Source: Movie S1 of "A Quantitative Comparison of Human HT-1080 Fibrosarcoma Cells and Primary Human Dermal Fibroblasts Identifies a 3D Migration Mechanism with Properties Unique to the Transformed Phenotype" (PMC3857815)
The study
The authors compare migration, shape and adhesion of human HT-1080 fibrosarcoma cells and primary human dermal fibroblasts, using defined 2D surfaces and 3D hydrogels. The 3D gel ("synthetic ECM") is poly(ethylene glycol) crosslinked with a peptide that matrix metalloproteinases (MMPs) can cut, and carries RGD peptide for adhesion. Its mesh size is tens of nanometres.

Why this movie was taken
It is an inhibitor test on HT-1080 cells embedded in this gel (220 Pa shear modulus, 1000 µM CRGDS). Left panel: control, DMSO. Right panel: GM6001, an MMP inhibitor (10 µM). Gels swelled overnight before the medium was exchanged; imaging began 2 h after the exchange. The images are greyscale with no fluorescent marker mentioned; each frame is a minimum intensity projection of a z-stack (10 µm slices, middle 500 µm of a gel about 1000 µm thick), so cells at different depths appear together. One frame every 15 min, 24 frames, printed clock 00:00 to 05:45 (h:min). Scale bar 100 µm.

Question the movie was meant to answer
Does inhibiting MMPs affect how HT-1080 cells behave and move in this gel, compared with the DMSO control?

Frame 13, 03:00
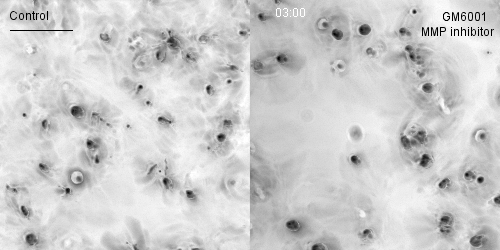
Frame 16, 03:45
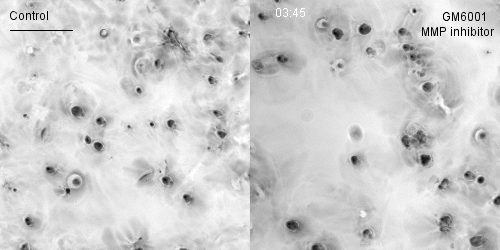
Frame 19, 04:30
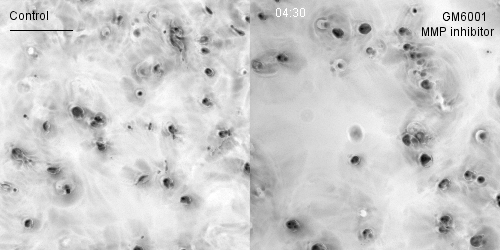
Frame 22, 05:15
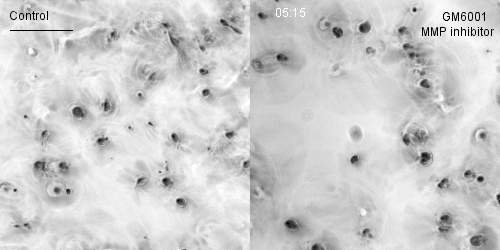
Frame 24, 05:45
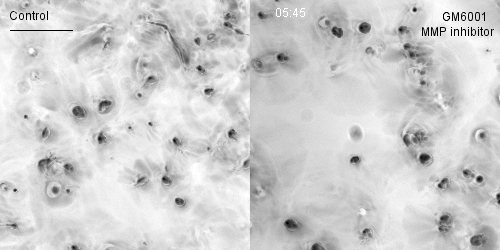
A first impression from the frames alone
A crowded focus of spikes becomes a long, dark, sinuous strand. In this region a star-like knot of dark processes is prominent around 02:45-03:45. It then becomes a bundle of roughly parallel lines, and by 05:30-05:45 one continuous, wavy strand several cell lengths long. The notes treat only single cells. Inference: several cells may have aligned in a shared, proteolytically opened channel, one cell may have become very elongated, or converging traction may have folded or torn the gel. The last would be cells restructuring an elastic, non-fibrous matrix over a long range. Nothing comparable appears in the inhibitor panel.

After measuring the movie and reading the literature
Knot of tumour cells becomes a thin line
Once, in one untreated gel, a dark knot that another tumour cell had crept up to drew out over about two hours into a line roughly 100 micrometres long; it is more likely cells than a fold in the gel, but whether it is several joined cells, one stretched cell or cells overlapping at different depths cannot be told.

What cannot be tested comes first. Whether this strand is several cells in contact, one cell, or cells at different depths needs nuclei or single slices, and the movie has neither. Cause and mechanism are untested.

The event itself is real and was seen once. In the control panel a compact dark mass (frames 8-12) sends out star-like processes, becomes a bundle of lines and ends as a thin bent strand. Its traced length grows from 59 to 98 um over frames 20-24, and 0 of 68-129 control and 0 of 47-63 inhibitor-panel comparison paths per frame are as continuously dark. Mean HT-1080 length here is about 27 um (Fig S1D).

The reading I slightly favour is two or more HT-1080 cells end to end (about 38%). One separate cell can be followed for about 60 um over 2 h, up to the edge of the knot, where it can no longer be distinguished, and no cell is obvious leaving it. But the supporting area measurement is mixed. My first version compared unlike quantities and is withdrawn. Measured alike, the knot holds more dark area than every other control-panel box in 7 of 16 frames, but not in the other 9, which include the three final strand frames; in the inhibitor panel at least one box matches it in all 16. As a connected object it is the largest in only 3 of 16 frames. Two-peaked objects are also common elsewhere (82 of 799 object-frames).

A single stretched cell (about 28%) is therefore a close rival. The paper shows single HT-1080s with bulges and constrictions (Fig 5) and bridged protrusions (Fig S11), so two dark bodies and a neck do not prove two cells. Against it, the longest clear single HT-1080 I found is about 65 um (S15). Overlap in projection (about 27%) is also open.

A gel fold or long-range pull is unlikely (about 5%): the one stationary dot beside the strand moved like three other stationary dots. Dots lower in the panel moved differently, so this is a weak test. No channel is visible.

0 of 4 other movies show a comparable strand. The paper uses the movie only for the inhibitor effect and excludes interacting cells from tracking. The nearest related results are multicellular endothelial strands in a degradable synthetic gel (PMC5575316) and collective melanoma invasion in this PEG chemistry (PMC4671067). What is left as new is one unlabelled event.

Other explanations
(1) One very stretched HT-1080, or one with a bridged protrusion or fragment, ~28%. For: bulges separated by constrictions are the paper's normal HT-1080 shape (Fig 5) and bridged secondary protrusions are in Fig S11, so two bodies and a neck do not imply two cells; dark area in f22-23 (710, 642 um2) is within the range of other boxes. Against: 98 um exceeds every clear single HT-1080 seen (longest ~65 um, S15, read); an incoming cell has to be accounted for. Division is a sub-case (HT1080s can divide elongated in collagen, PMC4872764); no mitotic figure identified. (2) Cells or processes at different depths lining up in a 500 um minimum projection, ~27%. For: 82 of 799 other objects have two peaks, the field is crowded, and the tracked cell may simply pass above or below. Against: sharp lines seem to join the bodies and the form evolves over 5 frames. (3) Gel fold, crack or long-range traction, ~5%. Against: the one stationary dot beside the strand moved (1.3, 1.7) px over f15-24, like 3 other stationary dots in the panel (1.0-1.4, 1.2-1.4 px). Running the other way: 4 further stationary-type dots, all lower in the panel, moved differently (three ~0; one 0.7, 0.5), so drift is not uniform, and the dot's depth is unknown. Weak test, n=1 landmark. (4) Contaminating fibroblast or other, ~2%: fibroblast-like shape, no evidence.

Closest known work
Nearest opened: PMC3857815 (source, passages): same cells, gel and movie; elongated, constricted and bridged single cells reported, which may cover this event; a ~100 um strand is not described. PMC5575316 (opened, passages): gel degradability switches endothelial cells between single-cell and multicellular strand invasion in synthetic dextran gel; differs in cell type, parent vessel and days-long time scale. PMC4671067 (opened, passages): same PEG chemistry, melanoma clusters invade singly and collectively in fibroblast coculture; differs in cell type and cluster start. PMC4872764 (opened, passages): elongated division of HT1080 in collagen. PMC4499882, PMC10980809, PMC9110550: openings in search results only. Left as new: at most one possible strand arising from separate HT-1080s within hours in this gel, n = 1 and unproven.

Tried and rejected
Withdrawn: the claim that the knot's area exceeds the 99th percentile of single objects, because the two were measured differently; the like-for-like test is mixed. Feret lengths from thresholding (74 um in f23, 62 um in f24) understate a strand that segmentation splits; path tracing was used. A larger box that holds more of the strand gives 1103, 1038, 773, 710, 964 um2 in f20-24, with no matched null. Template tracking of the dot jumped and was replaced; the bright control spot drifted off target in a check and was discarded; the landmark screen stopped before bright landmarks. A check failed part-way and a check printed nothing; redone in checks. The two-peak count (82 of 799) is pooled over frames, so it repeats the same cells and is not a count of independent overlaps. The tracked cell's last point (f17) lies inside the knot and is not used. Absence in the inhibitor panel is weak evidence, since migration is largely stopped there.

